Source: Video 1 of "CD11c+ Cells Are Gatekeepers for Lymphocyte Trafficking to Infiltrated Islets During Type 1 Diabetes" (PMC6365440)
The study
The authors use intravital 2-photon imaging of the pancreas in anaesthetised non-obese diabetic (NOD) mice, with cell transfers, to ask what T cells need to enter islets that already contain immune infiltrate.

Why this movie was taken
It is part of the basic description of T cell behaviour at islet blood vessels; it is a close-up matching Figure 1B. The recipient is a non-diabetic female NOD mouse over 10 weeks old. Green: in vitro activated, dye-labelled, islet-antigen-specific BDC-2.5 CD4 T cells, injected intravenously shortly before imaging (30 min in the methods). Red: vascular volume, labelled with injected fluorescent 70 kDa dextran. Colours are display colours; yellow is green-red overlap. Track lines were drawn by the authors; their colour is the authors' scoring of cell position, not fluorescence. Single panel; stacks had 3 µm z spacing. Imaging was done in segments of 30 min. Time stamp min:sec, 00:00 to 126:21. Scale bar 10 µm. The infiltration state of this islet is not given.

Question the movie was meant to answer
How do transferred T cells behave at the islet vessel wall, where do they go relative to it, and over what time?

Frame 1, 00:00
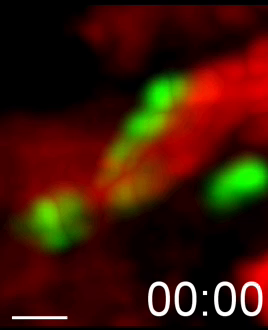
Islet capillaries are thin, fenestrated vessels that bring blood close to the endocrine cells, and in NOD mice they are also the route by which autoreactive T cells reach the beta cells. In other vascular beds, activated T cells tether and roll, arrest when chemokine signals activate their integrins, crawl along the endothelium, and then squeeze across it and its basement membrane. The BDC-2.5 CD4 cells here were activated before transfer, so they probably carry the integrins and chemokine receptors this needs. Dextran fills the plasma, so the movie can test whether each cell stays in the lumen, holds at the wall or enters the tissue, and how long that takes.

At the start, several T cells already occupy this vessel. A chain of them, or one or two elongated cells, lies along one margin of the dextran column, as expected of cells held against endothelium. Dimmer T cell signal overlaps dextran nearby, and a cluster sits further along, where dextran is weaker. Another T cell lies in a dextran-poor gap between vessels, probably already extravasated, although an unseen capillary could hold it. Overlap could also reflect cells above or below the lumen, given the coarse depth resolution, and a single time point cannot show arrest or crawling.

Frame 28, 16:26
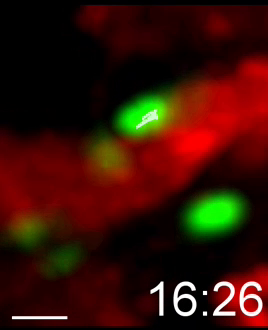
The T cell at the upper vessel margin is firmly held rather than carried off by flow. Over 16 minutes its track stays within about 4 µm, so it is arrested or probing locally, probably through integrins such as LFA-1 binding endothelial ICAM-1, although no adhesion molecule is labelled. The lobed chain draws together by about 5 minutes and is a compact oval by 11, which could be one stretched cell retracting or two cells coming to overlap. Dextran still borders its inner side, and no crossing is visible.

The dimmer T cells remain nearby but shift. One overlapping dextran moves several micrometres toward the arrested cell's margin, consistent with slow crawling along the wall. The cluster further along separates into two fading bodies, perhaps leaving the imaged depth. Dextran now fills more of the narrow stretch beside them, perhaps because cells vacated the lumen, though a focus change would look similar. The interstitial T cell stays in its gap and moves about 7 µm, part of which is tissue drift.

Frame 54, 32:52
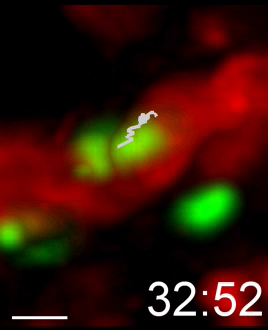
The arrested T cell switches from holding to slow crawling while staying with the vessel. Its track barely lengthens until about 25 minutes, then extends roughly 6 µm in 8 minutes, a little under 1 µm/min and partly drift. The cell now overlaps dextran, with plasma around its outer side too, so it probably crept around the luminal wall; a depth shift could also create the overlap. Nothing shows it crossing, and the authors' track keeps its colour.

The neighbouring T cell stretches toward it with small beads extending into the dextran, rounds up against it by about 25 minutes, then becomes lobed again. This suggests repeated probing of endothelium, probably actin-driven, although contact between the two could be only projection.

The interstitial T cell briefly extends a process yet barely moves beyond drift, perhaps held by a local antigen-presenting cell. One of the cells I suggested might be leaving the imaged depth has brightened, so it stayed.

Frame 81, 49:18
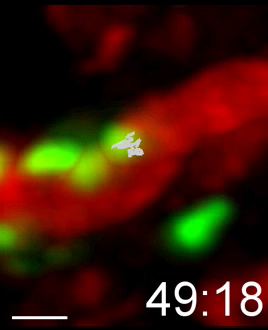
The vessel wall holds the tracked T cell again while at least one more T cell joins it. The crawl was short-lived: its path now folds back within about 6 µm, the oldest positions have dropped from the display, and the cell still overlaps dextran. Local probing without commitment to crossing fits best, and the authors' scoring is unchanged.

A newcomer overlaps dextran near the opposite margin at about 43 minutes, with the lower cluster still in place. If followed correctly, it moves roughly 10 µm across the vessel to lie elongated beside the neighbouring T cell by 49 minutes. At that pace it is probably crawling on endothelium rather than drifting in plasma. Another T cell appears upstream or downstream. Repeated capture suggests adhesive endothelium here, though cells could also have entered from another depth.

Faint T cell signal beyond the dextran margin may be abluminal or out of focus, so it does not establish crossing. The interstitial T cell stretches, shortens and becomes pear-shaped, moving only a few micrometres: motile machinery is active, but the cell stays confined.

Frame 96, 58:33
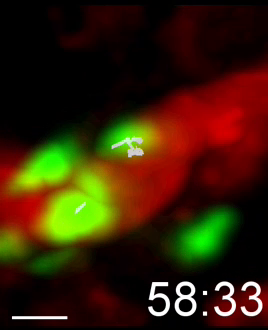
A new T cell lodges in the vessel, apparently captured from the blood. Dextran fills its site at 55:28; by 56:30 a bright, roughly 12 µm cell occupies it, and it stays within about 2 µm over the next two minutes. This abrupt stop fits rapid integrin-mediated arrest, probably after chemokine signalling, although the cell's size in a partly crowded lumen could also help trap it, and entry from another depth is possible. Its new track shares the first cell's colour.

The dim neighbouring cell rounds up and shifts a few micrometres into the lumen, then brightens and elongates against the newcomer, so it probably remains attached out of the brightest plane. The elongated cell beside it keeps a tail over dextran while its body lies toward the dextran-poor outer side: crawling or early crossing, but unproven.

The first tracked cell shifts back and forth locally, its outer edge again dextran-poor, which weakens my earlier idea of creeping around the wall. The interstitial cell changes shape but remains confined.

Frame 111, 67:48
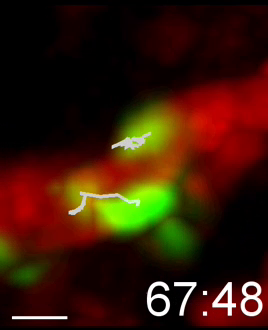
The newly lodged T cell converts arrest into crawling, moves along the vessel and stalls at the margin it began nearer. After a brief turn toward mid-lumen, its track advances about 11 µm net between 58:33 and 66:46, peaking near 3.5 µm/min. That is far slower than blood would carry a free cell and typical of integrin-dependent crawling. Dextran refills the vacated site, supporting a luminal position and weakening simple size trapping. By 67:48 the cell has stalled, its centre about 3 µm inside the dextran edge, lying along the wall as if probing for an exit, with no crossing visible and unchanged scoring. It overlapped the dim neighbour around 62 minutes, so identity rests partly on the track.

The elongated T cell probably makes the first exit in this field. At 62:40 it broadens over the outer margin; at 63:41 and 64:43 a bright cell, probably the same one, lies beyond it, with dextran overlap falling from about 80% to about 10% of its area, and it then leaves view. No track follows it, so identity and the crossing itself remain inferred.

The first tracked cell creeps a few micrometres along its margin. The interstitial cell rounds up, dims and shifts about 5 µm toward the vessel against the tissue drift, so it is moving actively.

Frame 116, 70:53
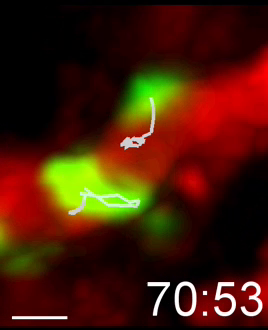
The lodged T cell abandons its stall at the margin and crawls back along the vessel, so that pause ended without crossing. Still until about 68:49, its track then retraces roughly 10 µm in two minutes, near 5 µm/min. Flow alone cannot readily explain opposite runs over nearly the same path; actin-driven crawling on endothelial adhesion sites probably does, perhaps searching for an exit. The body appears stretched to about 20 µm, with its bulk forward and a tail behind, but the dim neighbour merges with it and could account for part of that length or the apparent reversal.

The first tracked cell finally leaves its probing site, moving about 6 µm outward in three minutes, partly with tissue drift. Dextran fills the space behind it while its outer part becomes dextran-free, as expected if transmigration is beginning. About half of its area still overlaps dextran and the authors' scoring is unchanged, so crossing is incomplete or unproven. The interstitial cell remains just outside the vessel.

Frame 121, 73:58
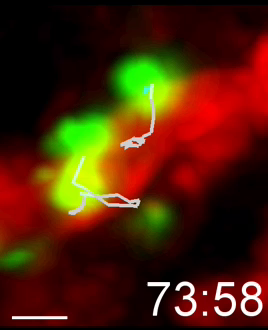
The first tracked T cell now appears to have left the lumen. By 72:56 the authors' track changes category, presumably to extravascular, with most of the body outside the dextran column. The cell then stays against the outer wall, perhaps held by basement membrane or perivascular cells, and its inner edge still overlaps dextran, through incomplete exit or blur. After at least 70 minutes in or at the vessel, the final passage took only minutes, so finding or being licensed to use an exit, rather than squeezing through, seems to be the slow step.

A second crossing seems to begin nearby. At 72:56 the merged T cells extend a process about 4 µm wide past the margin; a minute later it is a broad dextran-free lobe joined by a neck to a body over dextran. This hourglass form suggests actomyosin driving a cell through a tight endothelial gap. The lodged cell's track turns about 5 µm toward the neck but keeps its luminal scoring, so the lobe could instead belong to the dim neighbour.

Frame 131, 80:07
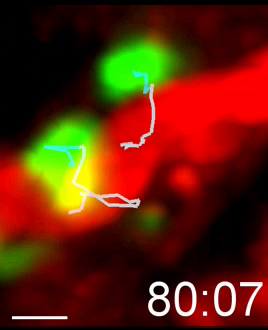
The lodged T cell completes its exit, settling the doubt about the lobe: the lobe was this cell, while the dim neighbour stays behind over dextran. At 74:59 most of its body is outside with a shrinking neck in the vessel. By 76:01 it stretches to roughly 18 µm along the outer wall, and by 77:03 it trails only a thin tail and the authors' scoring changes. Crossing thus took about four minutes after some 20 minutes in the lumen, again suggesting that finding an exit is the slower step. In lymph node venules, T cells take about 1.5 minutes to cross endothelium (PMC9715433).

Once out, it advances about 7 µm along the wall, then rounds up and turns back several micrometres, overlapping the neighbour. The first emigrant loses nearly all its dextran overlap by 79 minutes, even though the vessel signal is brightening, which confirms exit; yet it stays beside the vessel. Both are probably held by perivascular matrix or antigen-presenting cells. Dextran does not build up in the tissue beside either exit, so the endothelium probably sealed closely around them, though the vessel signal reaches display saturation by about 76 minutes and one-minute sampling could miss a brief leak. The exits lie only about 15 µm apart, perhaps a locally permissive segment.

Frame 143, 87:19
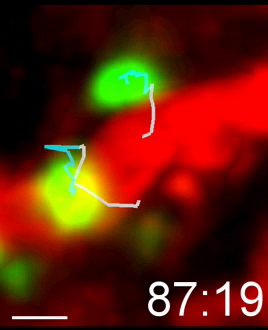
Both emigrated T cells stay beside the vessel rather than moving deeper into the islet, so leaving the lumen has not yet become migration away. The first emigrant slides about 3 µm along the outer wall over seven minutes, partly with tissue drift, while its body lengthens and shortens. It remains motile but is probably held by perivascular matrix or by antigen-presenting cells, which in islets often sit against vessels.

The second emigrant continues its turn back, about 5 µm at under 1 µm/min. By 86 minutes it and the dim neighbour appear as one rounded body overlapping dextran almost throughout. The spot it vacated stays dextran-free, supporting its earlier exit into tissue. The authors still score it as extravascular, so it is probably crawling over the vessel's outer face, above or below the lumen. Re-entry by reverse transmigration would look similar at this depth resolution, and its outline can no longer be separated from the neighbour's. No new crossing is visible.

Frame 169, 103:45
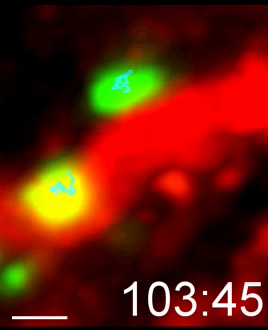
The two emigrated T cells settle beside the vessel instead of entering the islet tissue: about 16 minutes pass with almost no net migration. The first emigrant's path folds into loops within about 3 µm, while its body rounds and bulges outward near 95 minutes, then lengthens to about 13 µm along the wall. Its inner edge overlaps dextran again by 100-103 minutes, as expected if it flattens against the vessel. Its motile machinery is therefore active, but the cell is probably tethered, either by adhesion to perivascular matrix or by antigen presentation. In other work, islet macrophages anchored beside vessels present beta-cell antigen (PMC5938291), but none is labelled here.

The second emigrant wanders about 4 µm along the vessel and returns most of the way, still merged with any neighbour and still scored extravascular. Dextran now overlaps it almost completely, but the vessel signal is saturated on the display and spreads over more of the vessel around 95 minutes, so this is not good evidence for re-entry. Holding still does not exclude re-entry either, since luminal cells also arrested.

The T cell that began in the gap between vessels, now beside the opposite margin, fades steadily, probably leaving the imaged depth. No new capture or crossing is visible.

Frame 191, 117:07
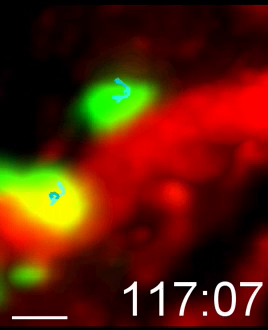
The second emigrant, or the neighbour merged with it, breaks its long stillness and remodels strongly, while the first emigrant remains parked on the outer wall. The merged body is round until about 110 minutes, then becomes a wedge at 113, its narrow end reaching across the dextran. By 117:07 that end has drawn in and a dextran-free band runs at least 10 µm along the outer margin and out of view, having appeared within about two minutes. Actin-driven spreading of an emigrated cell along the abluminal face would fit; so would the neighbour now crossing, or another T cell arriving from beyond the field. The track, still scored extravascular, moves only about 2-3 µm and does not follow the band, which favours a second cell.

The first emigrant shifts about 3 µm, more than half of it shared tissue drift, and becomes broader at one end, so it is still motile but probably tethered. Two hours in, neither tracked cell has moved deeper into the islet.

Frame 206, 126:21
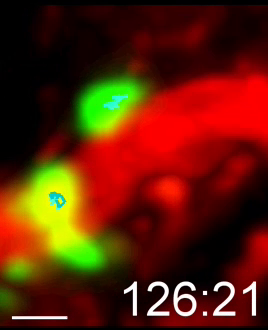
A further exit may be under way, this time through the vessel margin opposite the two tracked exits, and the movie ends before it is complete. The dextran-free band withdraws from view by about 119 minutes, so it was probably a transient process rather than a committed crossing there, unless its cell left view. By 122 minutes the merged body spans the vessel over about 18 µm; a minute later its dextran-free outer cap is gone and faint T cell signal lies beyond the far margin, as if one cell were shifting across. By 126:21 a bright dextran-free lobe, about 8 µm long, joins the overlapping body through a narrower neck, resembling the second emigrant's hourglass.

The dim neighbour is a likely candidate, because the second emigrant's track circles within about 3 µm and stays scored extravascular. However, the fading perivascular T cell occupied this same spot until about 119 minutes, so it could be returning to the imaged depth and touching the body. The emigrant spreading around the vessel could also look the same. Crossing is therefore suggested, not shown.

The first emigrant lengthens and rounds but stays on the outer wall. Leaving the lumen has therefore not led either tracked cell deeper for some 50 minutes, probably because perivascular contacts retain them.

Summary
Activated BDC-2.5 T cells reach the islet through its vessels. They probably hold to endothelium by integrins, crawl in search of an exit, and squeeze through a narrow opening into perivascular tissue. Several T cells already occupied the dextran-filled vessel at 00:00. The first tracked cell stayed in or at it for about 70 minutes, mostly probing within a few micrometres. A second lodged abruptly by 56:30, crawled about 11 µm along the vessel at up to about 3.5 µm/min, stalled, then apparently turned back near 70 minutes. An untracked elongated cell probably left first, between 62:40 and 64:43. The first tracked cell moved outward from about 68 minutes and was scored in a new category, presumably extravascular, by 72:56. The second formed an hourglass at 73:58 and trailed only a thin tail by 77:03. Both then remained beside the vessel for about 50 minutes, still changing shape, although the second again overlapped dextran. At 126:21 a dextran-free lobe at the opposite margin may mark another, unfinished exit, or a perivascular T cell that had faded there minutes earlier.

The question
Partly answered. The T cells arrest, probe and crawl at the vessel, then two tracked cells and probably one untracked cell leave it. Waiting lasted at least 70 minutes for one tracked cell and about 20 for the other; passage itself took minutes. Frames at 49:18 and 70:53 show holding and crawling, 62:40 to 64:43 and 72:56 to 77:03 the exits, and 87:19 to 126:21 retention nearby. The first tracked exit is clearest, because that cell loses nearly all dextran overlap by 79 minutes while dextran brightens. Dextran saturates the display from about 76 minutes, so later overlap says little about position. The second cell's later position is uncertain: it merges with a neighbour and re-entry cannot be excluded. Two tracked cells in one selected field cannot give typical rates, or show whether antigen or existing infiltrate is required.

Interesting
1. The two tracked exits occurred about 15 µm apart and within minutes of each other, and the probable untracked exit used the same margin about 10 minutes earlier. The vessel segment may be locally permissive, as in lymph node venules where T cells share exit hot spots (PMC9715433), or one cell may have eased the next one's passage. Confidence is low with so few events. Map many exits against ICAM-1, VCAM-1, basement membrane and perivascular macrophages, and compare their spacing with random placement.

2. Both emigrants stayed at the outer wall for about 50 minutes despite active shape changes; in lymph node venules T cells spend about 21 ± 18 minutes in the perivascular channel (PMC9715433). Antigen-presenting cells or matrix may retain them; islet macrophages sit beside vessels (PMC5938291). Retention is well supported for the first cell and moderately for the second; its cause is unknown. Image labelled CD11c cells, block MHC class II after exit, and compare T cells of another specificity.

3. The second cell apparently ran in opposite directions over nearly the same path, suggesting crawling not dictated by flow. Confidence is moderate, because a merged neighbour could mimic the reversal. Use two dye colours, faster imaging and flow tracers, then block LFA-1 or Gαi signalling.

